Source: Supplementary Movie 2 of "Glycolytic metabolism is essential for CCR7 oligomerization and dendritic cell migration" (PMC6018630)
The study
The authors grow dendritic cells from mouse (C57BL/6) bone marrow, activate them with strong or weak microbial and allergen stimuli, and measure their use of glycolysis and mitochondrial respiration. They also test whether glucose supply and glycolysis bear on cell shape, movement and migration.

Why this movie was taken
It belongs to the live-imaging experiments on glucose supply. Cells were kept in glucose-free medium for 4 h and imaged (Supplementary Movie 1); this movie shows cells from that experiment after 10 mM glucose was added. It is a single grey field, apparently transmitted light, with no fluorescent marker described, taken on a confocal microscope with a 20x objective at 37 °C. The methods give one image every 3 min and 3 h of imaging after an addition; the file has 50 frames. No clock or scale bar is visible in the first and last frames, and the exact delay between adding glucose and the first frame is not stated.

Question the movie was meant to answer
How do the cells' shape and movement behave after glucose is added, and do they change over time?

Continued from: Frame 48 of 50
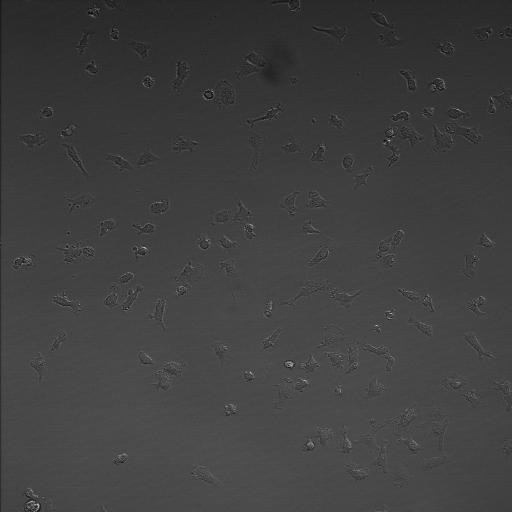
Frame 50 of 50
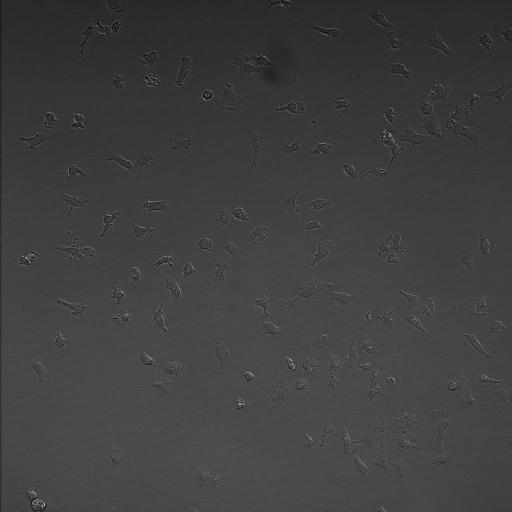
The dendritic cells end the movie still crawling and cycling between shapes, though less vigorously than they began. The small cell near the centre now sends a process toward a different neighbour over the first interval (about 3 min). By the next they touch and both are broader, while its former long partner stays extended close by. Contact and spreading coincide again, but the neighbour had just rounded from a spindle, so it may simply be in its own cycle.

An isolated compact cell at the lower left flattens without any touching neighbour. At the upper right, a rounded, ruffled cell becomes angular, then elongated, so contraction again proves reversible. Three cells at the upper left converge into a touching chain. At the granular patch, very few remnants remain outside the elongated cell.

Over roughly 147 min at the stated rate, motility is sustained at a level that changes about 32% of the cell area per image, below the 37% of the first 18 min but above anything in the glucose-free movie of this field (about 24% falling to 17%). The mix of shapes shows no clear trend. Glucose therefore probably raised movement before or as imaging began, with an early peak that settled; control medium without glucose would be needed to exclude handling.

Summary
Bone-marrow dendritic cells move by coupling actin-driven spreading at one end with adhesion and actomyosin contraction at the other, work that consumes ATP from glycolysis or respiration. In glucose, the cells were already mixed in shape at the first frame and crawling within minutes. Movement was strongest at the start: about 37% of the cell-covered area changed per image over the first 18 min, easing to about 30% by 60 to 80 min and about 32% at the end. Cells kept switching between flat, elongated and compact forms, often within one 3-min interval. Tails stayed anchored, then recoiled, and some compact cells travelled about two body lengths in 6 min without tails, even near 138 min. Others stayed in place; one bipolar cell at the right held nearly the same position and orientation from about 48 to 147 min. Contacts usually lasted minutes, though one small cell repeatedly left and rejoined the same long neighbour from about 72 to 141 min. Two smoothly rounded cells probably divided, by about 63 and 75 min. Motility and mixed shapes persisted to about 147 min. Molecular causes are inferred; none was labelled.

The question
The movie, read with the authors' glucose-free movie of the same field, largely answers it. Without glucose, nearly half of the cell outlines are round and only about 24%, falling to 17%, of cell area changes per image. After glucose, about a fifth to a quarter are round, and area change is higher in every part of the field. The long process and cell layout at the end of the first movie are recognisable in frame 1, so these are the same cells. Within the glucose movie, shape mix does not drift clearly, whereas movement falls from its early peak over about the first 45 min and then holds. The glucose-free movie slowly loses focus, which exaggerates its rounding and stillness, but its early, sharp frames already move less. The exact delay is unknown, one field is shown, and there is no control for adding medium without glucose, so handling cannot be excluded.

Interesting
First, cells cycle between spread and compact states asynchronously and with little travel, even when isolated (frames 19, 40 to 47). In confined immature dendritic cells, slow phases coincide with myosin IIA moving to the front, where it aids antigen capture (PMC4491822); something similar may act here. The cycling is clear; true periodicity is not. Track cell area with labelled actin and myosin, with and without glycolytic inhibition.

Second, the granular patch at the left probably consists of dead-cell remnants: a fragmenting body occupied the spot before glucose. Its small bodies are scattered around frames 12 to 27, but by frame 50 very few lie outside one elongated cell that stays among them. Dendritic cells may be engulfing them, though covering or drifting away is possible, so my confidence is moderate to low. Label dead cells with a pH-sensitive dye and block phagocytosis.

Third, two cells probably divided: one left of centre, round from about frame 11 and separating between frames 20 and 22, and a smaller one in the lower right centre, separating between frames 25 and 27. The first pair is still side by side at frame 50, about 84 min later. Division is likely; cell identity is uncertain, since marrow cultures contain proliferating immature cells (PMC13259754). Combine a DNA reporter with CD11c staining, and compare division rates with and without glucose.

